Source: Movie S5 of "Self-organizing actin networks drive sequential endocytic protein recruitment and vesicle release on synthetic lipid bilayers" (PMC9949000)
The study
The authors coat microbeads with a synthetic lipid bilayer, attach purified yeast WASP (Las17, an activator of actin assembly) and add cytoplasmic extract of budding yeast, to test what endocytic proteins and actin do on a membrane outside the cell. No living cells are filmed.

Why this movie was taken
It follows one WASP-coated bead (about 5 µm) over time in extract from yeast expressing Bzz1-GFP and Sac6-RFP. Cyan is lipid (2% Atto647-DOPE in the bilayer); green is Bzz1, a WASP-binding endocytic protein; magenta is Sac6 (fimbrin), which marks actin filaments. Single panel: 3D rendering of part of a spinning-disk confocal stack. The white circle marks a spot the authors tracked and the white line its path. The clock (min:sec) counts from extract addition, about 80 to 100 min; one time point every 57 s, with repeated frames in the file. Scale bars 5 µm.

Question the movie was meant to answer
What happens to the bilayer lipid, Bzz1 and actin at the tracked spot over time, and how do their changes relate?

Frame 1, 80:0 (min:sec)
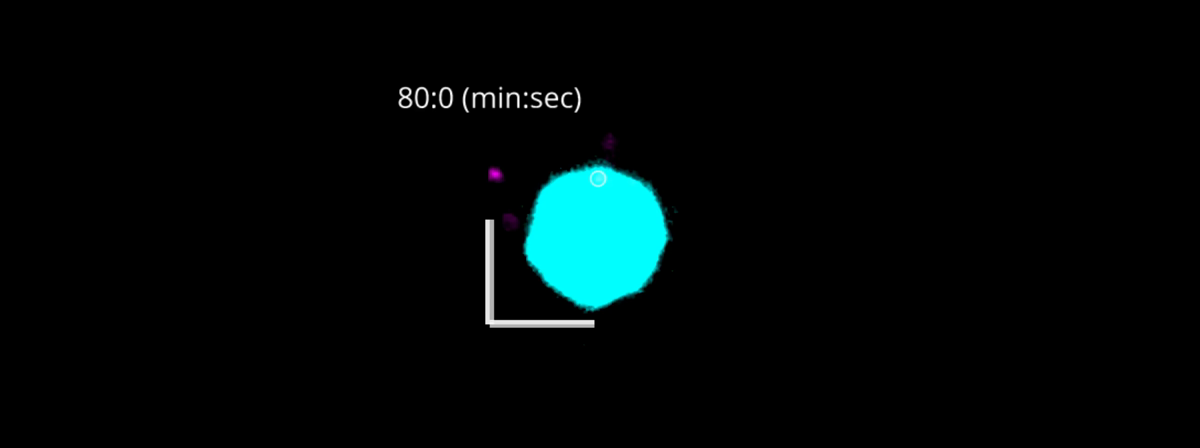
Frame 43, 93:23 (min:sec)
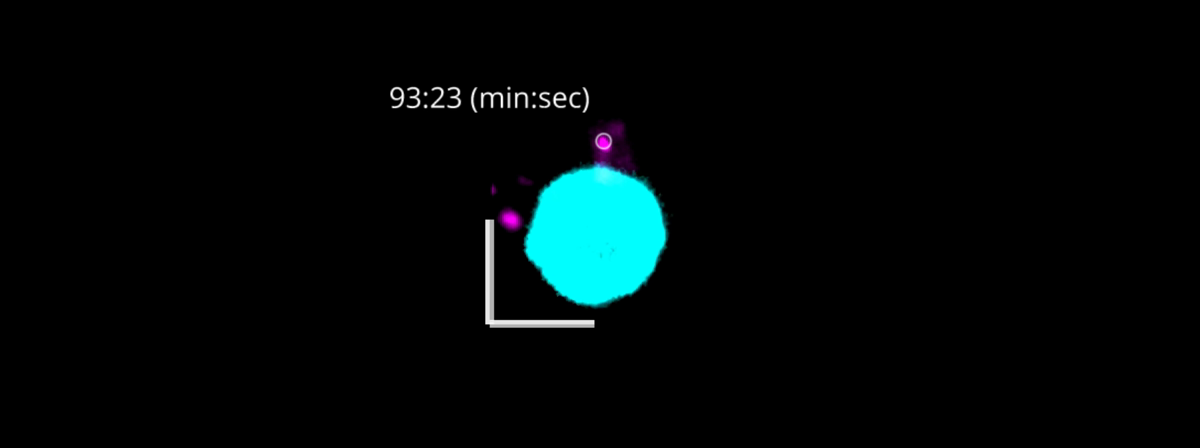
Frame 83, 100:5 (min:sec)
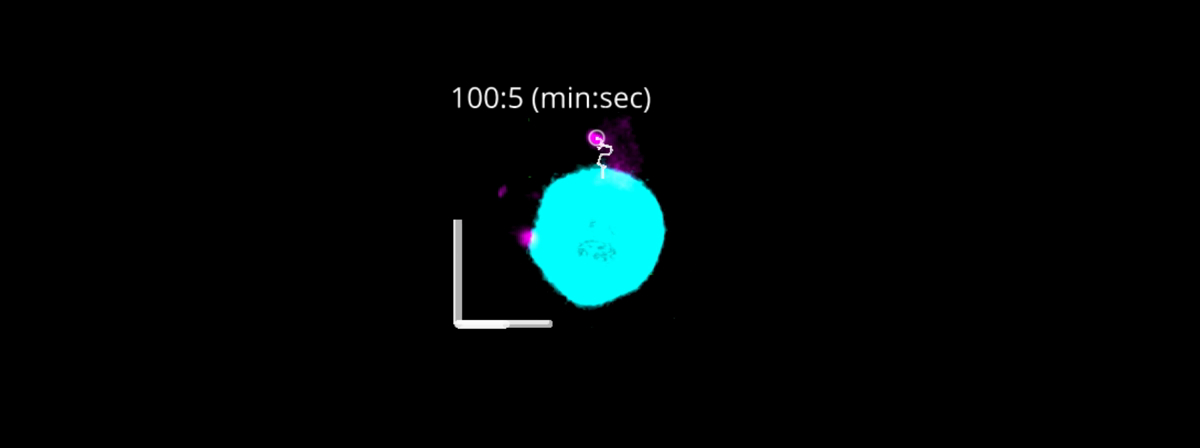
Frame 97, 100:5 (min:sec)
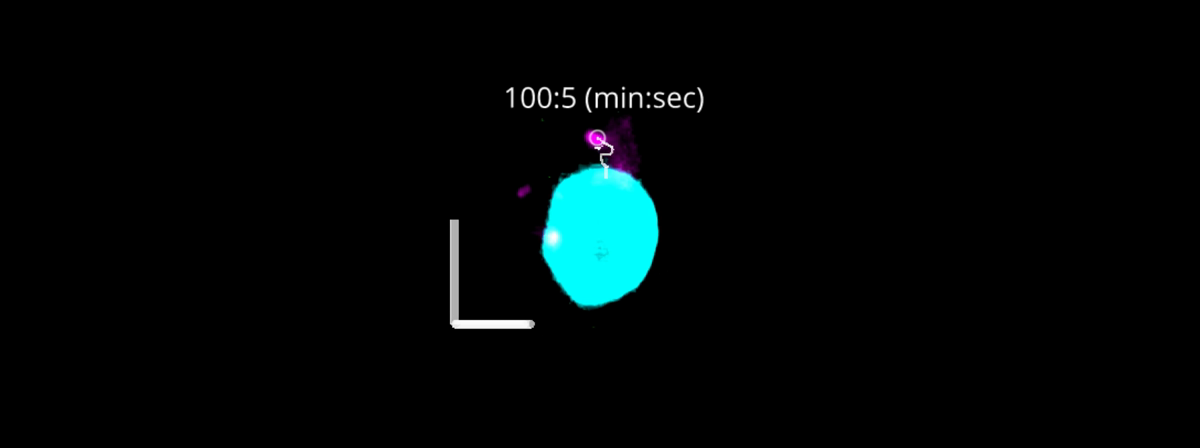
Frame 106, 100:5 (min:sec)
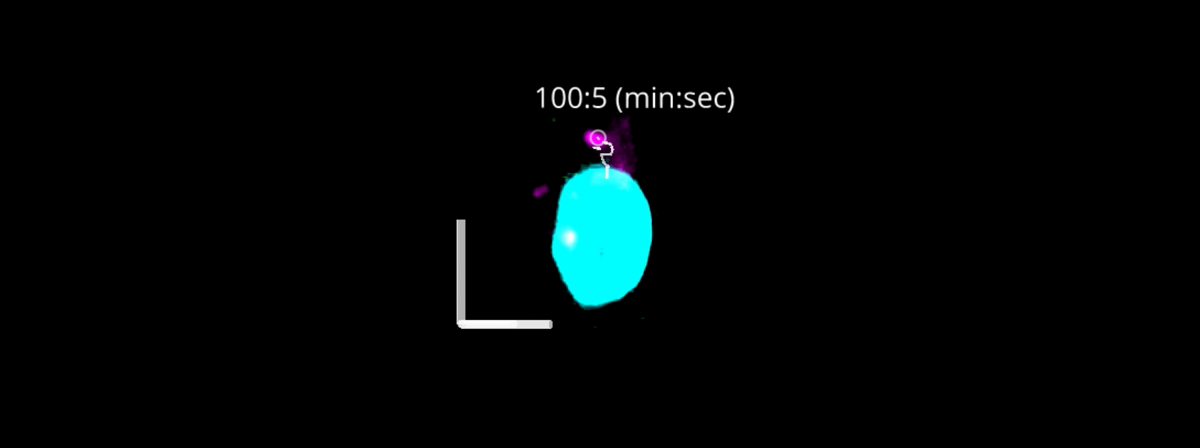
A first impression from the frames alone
Lipid rides on the outer side of the actin as the spot departs. Seen: between 85:44 and 92:26 lipid sits slightly farther from the bead than Sac6 (under 0.2 µm, from my earlier notes), and a faint lipid bridge is present at 85:44. Established: the extract side corresponds to cytoplasm, so an inward-moving endocytic vesicle would have actin behind it on the plasma membrane side. Inference: filaments growing between bilayer and bud push the lipid outward, reproducing endocytic polarity without turgor, cell wall or cargo. The offset is near the resolution limit.

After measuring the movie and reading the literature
Lipid bud sits slightly ahead of its actin
In this one budding event the lipid spot lies about 0.1-0.2 µm farther from the bead than the brightest actin at 8 of 8 time points, but the colour channels could not be aligned against a reference and none of three other budding movies shows a steady copy, so it does not show that actin pushes the bud from behind.

The test this claim needs, aligned colour channels or sites on several sides of a bead, could not be run. The spot stays at the top of the bead, so 'away from the bead' and 'up on screen' are one direction. The bead is almost invisible in the Sac6 channel and cannot serve as a mark, and the Methods read describe no registration.

What is seen is an offset in one event. When the bud leaves, from 85:44 to 92:26, the lipid spot is farther from the bead than the Sac6 centroid at 8 of 8 distinct time points, by 0.08-0.14 µm. Figure 3A, the same event with channels separate, agrees at 6 of 6 times, about 0.14-0.19 µm by eye. A lipid stalk joins bud and bead at 85:44-85:45. The gap is about one camera pixel by my estimate. Sac6 is also denser on the bead side at 8 of 8 points, but a channel shift could give that too. Movement between exposures is too slow to explain the gap, and clipping changes its size but not its sign.

What it means is untested, and the sister movies do not help the strong claim: 0 of 3 show a steady copy. In S6 a Sac6 cap reaches beyond the lipid, and Figure S4 shows the lipid tip below the top of a taller Sac6 column. Sac6 ahead of the tracked centre reads 94-109 grey levels in 4 valid S6 frames against 5-47 in the main movie, though display scaling may differ. In S7 actin is mainly to the side. S8 is mixed: bright actin distal to the lipid at first, lipid on the outer side in some frames, actin all round later. In favour of the finding, ring readings in S6-S8 are higher on the bead side, but bead haze and rim actin overlap that side.

The simplest reading is an uneven actin clump holding the vesicle and linked to the bead by an actin column; a fixed colour shift is a serious rival. Rear pushing is possible in this event but not shown. The paper already says growing actin propels the vesicle about 2 µm away and calls the force pulling rather than pushing. In living yeast, actin growing above a WASP ring at the membrane base and pulling membrane inward is established. What is left as new is a small, unreported and unregistered offset in one event.

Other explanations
1) Misregistration or chromatic shift between Atto647 and RFP (about 33%). For: the offset is about one camera pixel (0.16 µm, inferred from an assumed 16 µm iXon pixel at 100x); it keeps one screen direction; no registration step is named in the Methods read. It could also produce the unequal ring values in a check. Against: in S6, also at the top of its bead, Sac6 reaches past the lipid; but the renders may be rotated (S8 is turned between Figure S4 and the movie), and a larger Sac6 cap could coexist with a shift, so this does not exclude it. 2) Rear pushing by actin between bilayer and bud (about 12%). For: outward motion, about 4.11 to 4.67 µm from an estimated bead centre; some S8 frames with lipid on the outer side; fewer vesicles with latrunculin A in the paper, which supports a need for actin but not where it pushes. Against: S6, S7 and the other S8 frames. 3) Sequential exposure while the spot moves (about 3%): about 7 px in 288 s is 0.065 µm per 57 s, below the offset. 4) Display clipping alone (about 2%): affects size, but the green channel and Figure 3A keep the sign.

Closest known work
Nearest: PMC9949000 (source, opened), same event and the same actin-propelled departure; what is left as new is only the unreported lipid-to-Sac6 offset, unregistered, in 1 event. PMC6086932 (Mund et al. 2018, opened): in living yeast Las17 stays at the membrane base, actin grows inward above it and pulls the membrane through Sla2/Ent; same base-growth idea, but live cells, nanometre resolution and a network around the invagination. The source reports that Sla2 does not localise to these bilayers, so that link is unlikely here. PMC3236215 and PMC3891563 (abstracts only): actin comets and tails propelling other cargo. PMC10235984 (published PNAS version): tried, not in the open collection.

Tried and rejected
Blue-minus-red as a distance measure: clipped, used only for sign. Vertical profiles: contaminated by the drawn circle and bead saturation. The argument that inward/outward Sac6 ratios rule out a rigid shift: withdrawn, because shifting a blurred spot also changes those values. Automatic circle finding failed in S6 frames 286 and 289 and S7 frames 129 and 145, excluded; S8 positions were not all checked, so S8 is read mainly from images. In S6-S8 the ring reading was higher inward than outward in 4 of 4 valid S6 frames, 5 of 5 valid S7 frames and 14 of 14 S8 frames, which on its face favours the finding; I do not count it because the inward sector overlaps bead, bead haze or rim actin. S8 frame 53 shows lipid beyond most Sac6, also in its favour. Bead registration through Sac6 was not possible: about 0.4 grey levels in the bead. The final rotation cannot test depth because the spot's lipid has gone. A first scale of 47 px/µm was wrong and was replaced by 21.5.

